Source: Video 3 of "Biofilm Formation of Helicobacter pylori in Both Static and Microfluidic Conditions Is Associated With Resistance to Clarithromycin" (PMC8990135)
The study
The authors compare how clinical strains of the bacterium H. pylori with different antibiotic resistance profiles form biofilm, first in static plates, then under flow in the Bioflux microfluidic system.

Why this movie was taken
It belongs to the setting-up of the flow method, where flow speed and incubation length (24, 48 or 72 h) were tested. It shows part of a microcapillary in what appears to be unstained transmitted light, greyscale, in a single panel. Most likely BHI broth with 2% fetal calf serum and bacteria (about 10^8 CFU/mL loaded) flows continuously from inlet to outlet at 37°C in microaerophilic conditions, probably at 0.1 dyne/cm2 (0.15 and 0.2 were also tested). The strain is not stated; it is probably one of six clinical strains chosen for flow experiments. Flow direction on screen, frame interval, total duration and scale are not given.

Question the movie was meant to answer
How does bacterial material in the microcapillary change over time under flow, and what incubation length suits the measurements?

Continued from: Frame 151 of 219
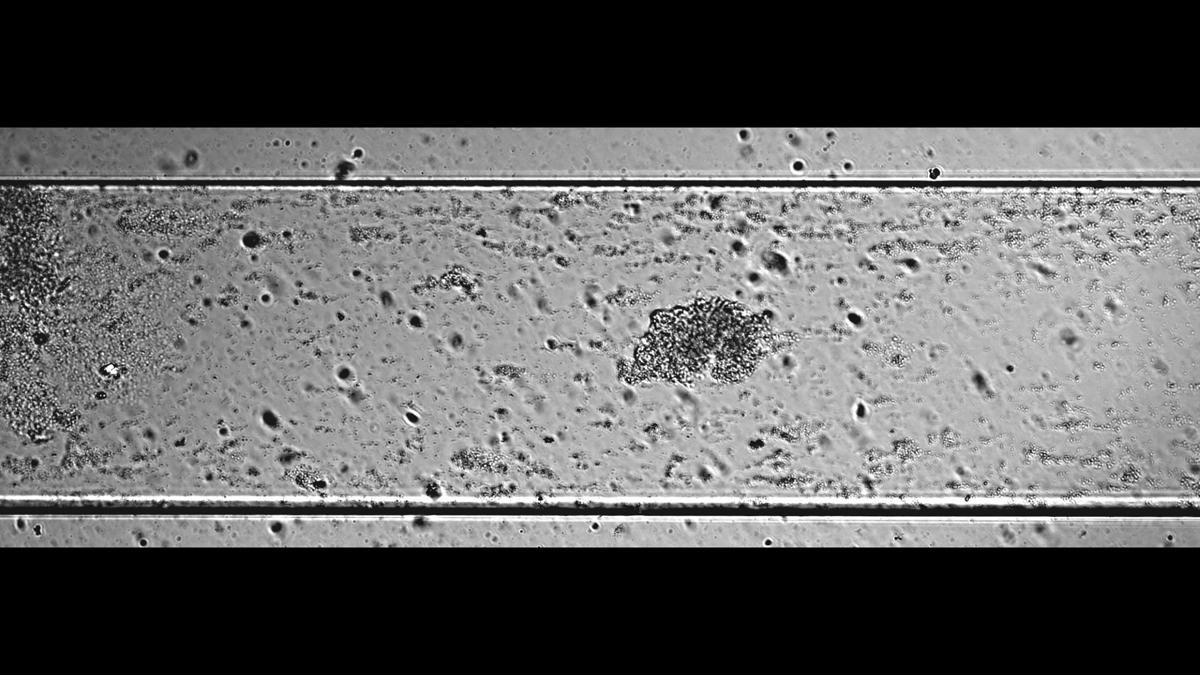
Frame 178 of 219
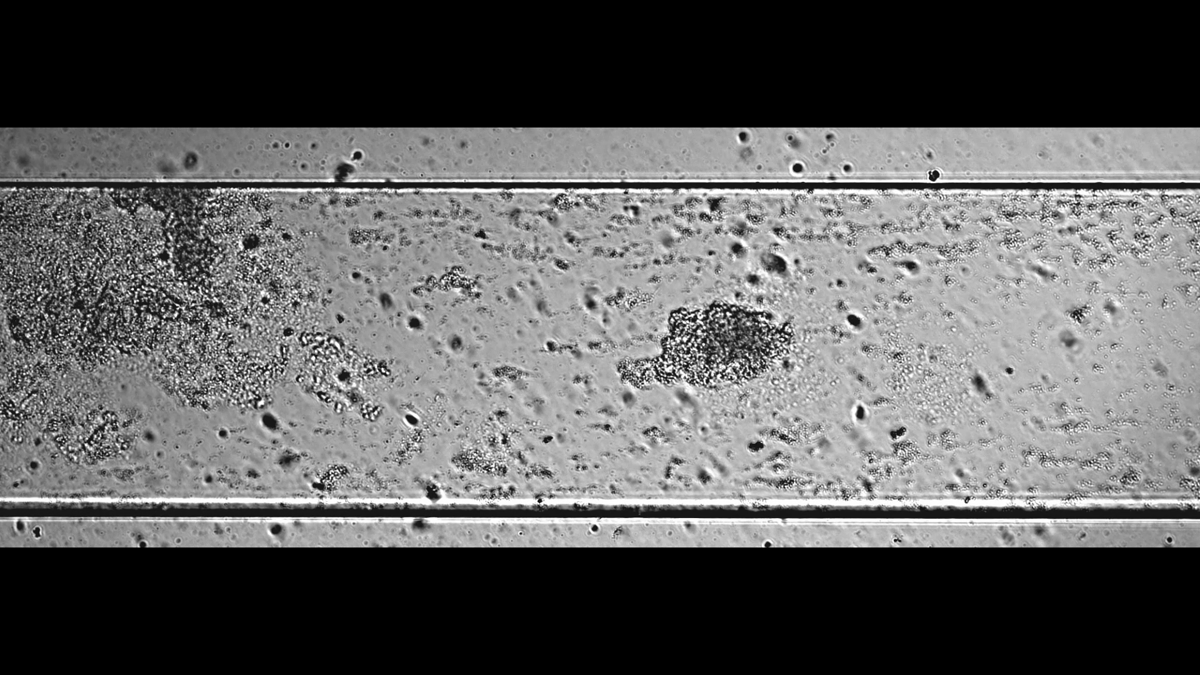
H. pylori is now sliding into the left part of the channel as a cohesive, probably multilayered sheet. The dense mass near the upper wall creeps at first, then advances rightward in large steps late in the interval. It keeps a recognisable dark band as more material follows, so these cells are moving together; division alone would not carry that pattern along. Drag probably overcomes weak surface contacts while cell contacts, perhaps with matrix, hold the sheet together. The long-lived refractile body disappears as the sheet advances, either carried off or covered, and a gap opens in the sheet's lower part.

A smaller fragment, already separate near the lower wall, folds and shifts rightward, so cohesion also has limits. The mid-channel aggregate's left tip stays put while its body edges right by about a cell length, consistent with a tether resisting left-to-right flow. Loose granular cells increase farther right, perhaps shed from it. Side-wall microcolonies toward the right end barely change, so the added coverage mainly reflects import, not local growth.

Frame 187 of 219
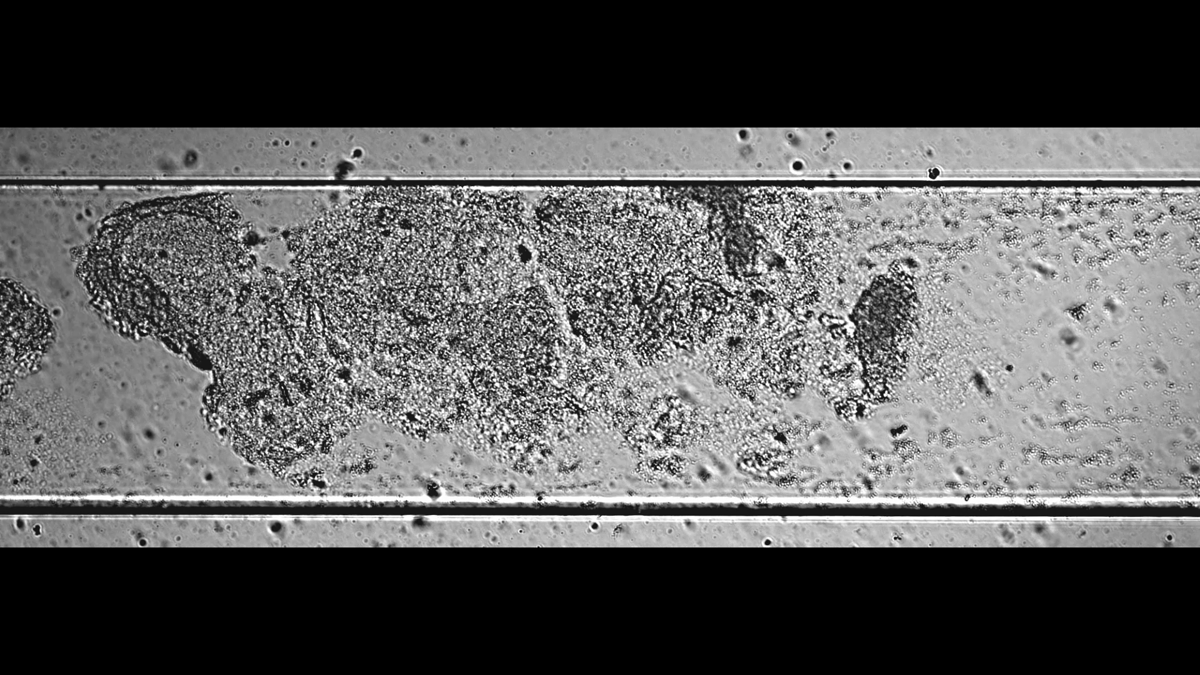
H. pylori is moving through the channel as one detached raft of biofilm. The sheet advances modestly at first, then jumps right by roughly a third of the visible channel in the last step. Its dark band and a seam behind it keep nearly the same spacing, so cell contacts, probably with matrix, carry the load while the surface grip slips.

The raft's trailing margin now comes into view, dark and thick as if curled or folded, with largely bare surface behind it. Frame 178's "import" therefore did not leave a lasting layer: the left end gained and then lost biomass. Older microcolonies there may have been swept up, though new cells dot the lower side and another aggregate is entering.

The mid-channel aggregate holds its place until the sheet arrives, then shifts right, turns across the channel and compacts. Contact pushing probably broke its tether, although a flow surge could have moved both. Wall microcolonies beyond the raft persist.

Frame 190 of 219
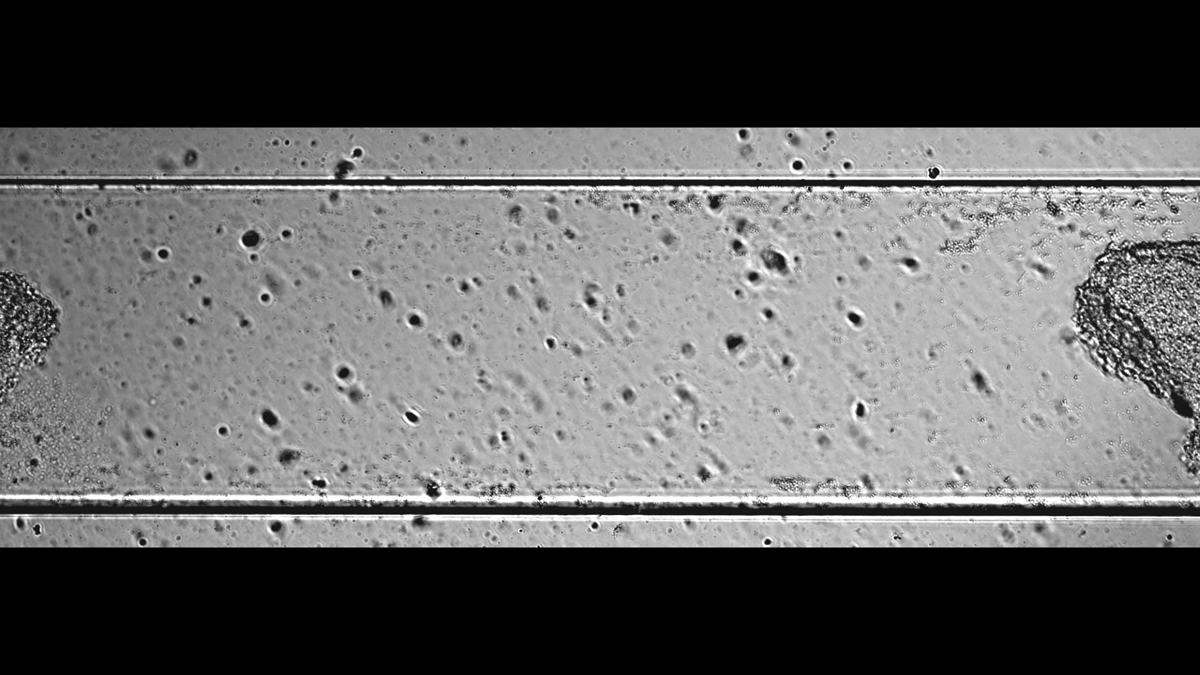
The H. pylori raft has been carried almost out of view, sweeping away most of the local biofilm. Between two successive exposures its trailing margin travels right by about four-fifths of the visible channel, yet keeps its thick, curled edge and attached dark body. The cells must therefore still hold each other, probably through matrix, while surface grip has largely failed. The speed of the passage is unknown, because nothing between the two exposures was recorded.

The raft leaves a nearly bare floor. Midline groups ahead of it have gone, including the long chain near the lower wall, so they were probably scraped off or gathered up. Survivors are mostly clusters along the upper wall toward the right end, with only a thin strip at the lower wall; shear may be weaker there, or the raft passed less closely. Frame 187's persistence of wall microcolonies was therefore only partial.

Behind it, the entering aggregate and its neighbouring scattered cells barely move, so anchorage differs sharply between pieces. Blurred dark bodies remain where the raft passed, confirming they are mostly out-of-plane debris. Biomass measured here would have collapsed without any need for cell death.

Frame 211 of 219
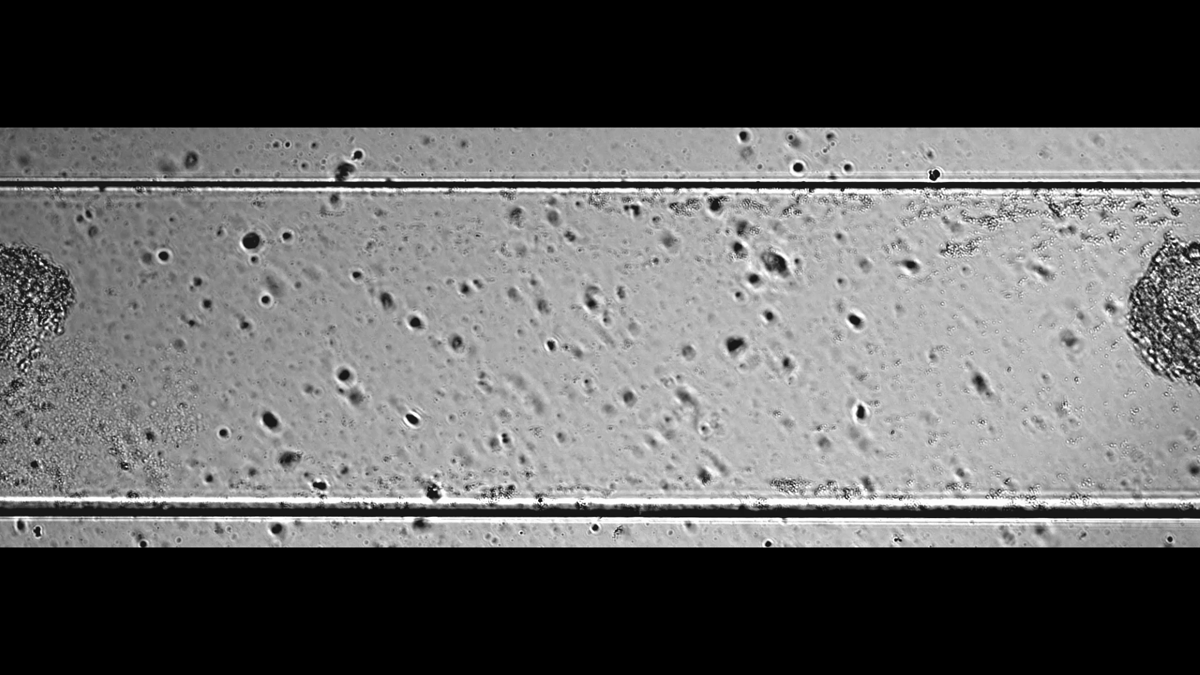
The H. pylori raft has caught again, then slipped, so it travels in a stick-slip manner. Its trailing margin hardly moves through most of the interval, creeps slightly faster, then slips in two successive steps, each about 6–7% of the channel's width, with its thick, curled edge still recognisable. Cohesion therefore persists. My frame 190 view that surface grip had largely failed was too strong: some part, perhaps out of view, held the raft until drag overcame it. A temporary drop in flow could also explain the stall.

The newly exposed floor carries only a few scattered rods. The larger blurred body that emerges there sat in the same place long before the raft arrived, so it is debris uncovered rather than a cluster left behind.

The aggregate entering at the left creeps rightward only slightly and then slows, while granular cells beside it along the lower channel become denser and spread rightward. This steadier spread fits shedding or capture from passing broth, with division possible, and begins local re-seeding. Most of the swept midline stays sparse and the upper-wall microcolonies toward the right end persist, so recolonisation lags well behind loss.

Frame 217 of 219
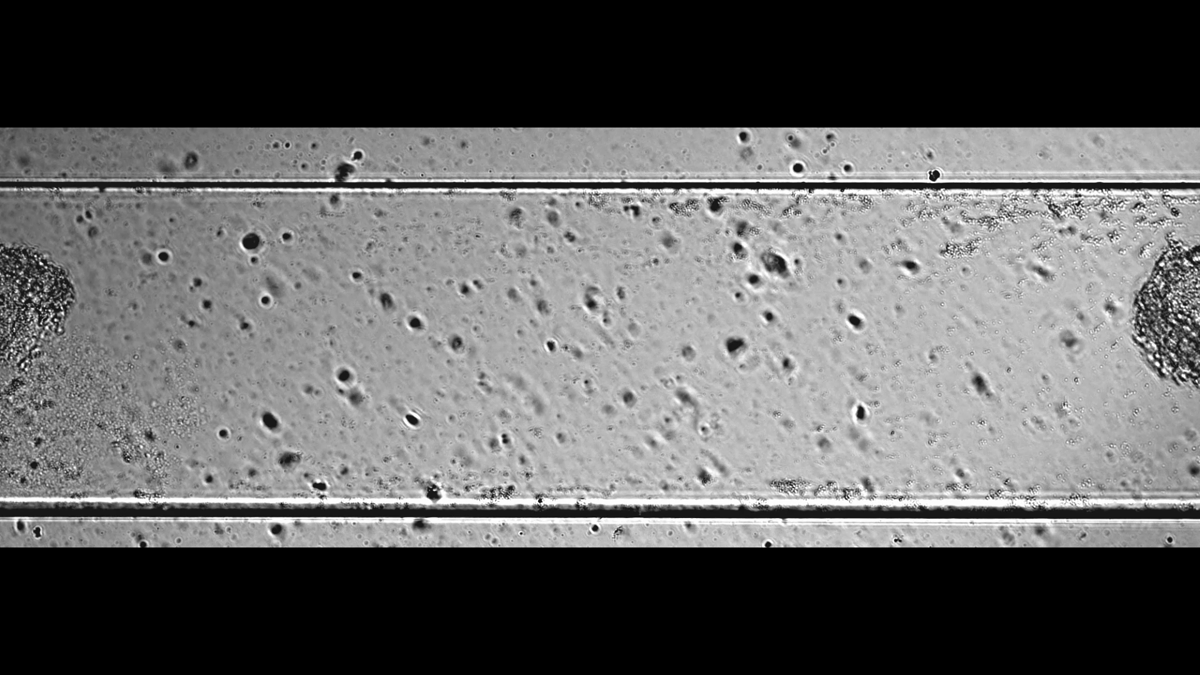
The H. pylori raft slows again after its two slips. Its curled margin edges right by less than a cell length, while the small projection on its upper side keeps its place, so the raft is probably being stretched or turned about a local tether rather than sliding as a rigid block. This supports the stick-slip reading at frame 211 and suggests that at least one anchor lies at the visible upper edge, although weaker flow could also explain the slowing.

That movement belongs to the first half of the interval. The last exposure is practically identical to the one before it, down to the scattered cells, so it is probably a repeat and cannot show that the raft has stopped.

Elsewhere, in the one real step available, the aggregate at the left end, the granular cells beside it and the upper-wall microcolonies keep their positions and extent. One step is too short to say that re-seeding has paused. The midline stays almost bare, so local biomass near the end of the movie probably reflects which pieces have lodged here more than how long the bacteria have grown.

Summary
*H. pylori* biofilm in this channel depends on three things: how firmly cells hold the surface, how firmly they hold each other, and the drag of the flowing broth. No clock is shown, so times are frame numbers; each exposure is held for three frames, giving 73 exposures, at least two of them near-exact repeats (frames 73 and 217). Scattered rods hold fast at frames 1–4, cluster by frame 7, and form elongated microcolonies densest near the side walls. Covered area rises fast to about frame 20, then stays nearly flat. Capture from the broth probably dominates, with some division. Compact aggregates then appear abruptly and two broad patches form (frames 52–94), but both are gone by frame 97, while many wall microcolonies survive. Large pieces enter at frame 145. A cohesive raft slides through, fills much of the channel at frame 187, and by frame 190 has swept most of it bare. The raft then sticks, slips twice and slows again, while granular cells beside a new aggregate re-seed the left end. Cohesion, probably through an unseen matrix, therefore outlasts surface grip. The movie shows a cycle of attachment, plateau, sloughing and partial re-seeding, rather than steady maturation.

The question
Partly answered. Bacterial material gains quickly (frames 1–20), holds a plateau while patches form on it (about 20–96), sloughs (97), is replaced by imported pieces (145–187), then is swept to a nearly bare floor with slow re-seeding (190–217). A late reading can be high at frame 187 and collapse by frame 190 without cell death. The plateau, best before the patches arrive at frame 52 and at latest before frame 97, suits measurement. Two other movies of the study, also 73 exposures long, plateau in the same way and lose most of their material in one step, by frames 172 and 178, so the late collapse is not peculiar to this field; loss this close in time may reflect age, exhausted broth or a shared change in flow. If the exposures were hourly, 73 would span 72 h and 24 h would fall near frame 73, on the plateau, but that interval is a guess. Later work citing this flow model used 24 h at 0.1 dyne/cm2 (PMC11513322). The strains and shear values of these movies are not known, so those effects cannot be compared.

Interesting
First, the raft keeps its curled edge while travelling most of the visible channel (frames 187–190), so cells hold each other better than the floor. Confidence is high for cohesion, low for its chemistry: matrix is likely, but flagella and pili-like links also join cells in static *H. pylori* biofilms (PMC7695850). DNase, protease or polysaccharide-degrading enzymes under flow, with matrix stains and flagellar mutants, would test which matters.

Second, some microcolonies outlast these losses, especially near the upper wall toward the right end, and older midline groups reappear unstripped when an aggregate moves off them (frames 142–148). They may sit in lower shear, adhere more strongly, or have been touched lightly. Confidence is moderate. Flow mapping with beads, stepped shear and adhesin mutants such as *babA* or *sabA*, on suitably coated surfaces, could separate these.

Third, cells look increasingly granular from frame 13 onward. This could be coccoid conversion, upright rods or focus; confidence is low. Static biofilms of strain G27 on an abiotic surface are mostly coccoid at 72 h (PMC7695850), so conversion is plausible. High-magnification confocal imaging with membrane and viability stains would decide, and matters because coccoid forms are reported not to be susceptible to antibiotics (PMC7345126).

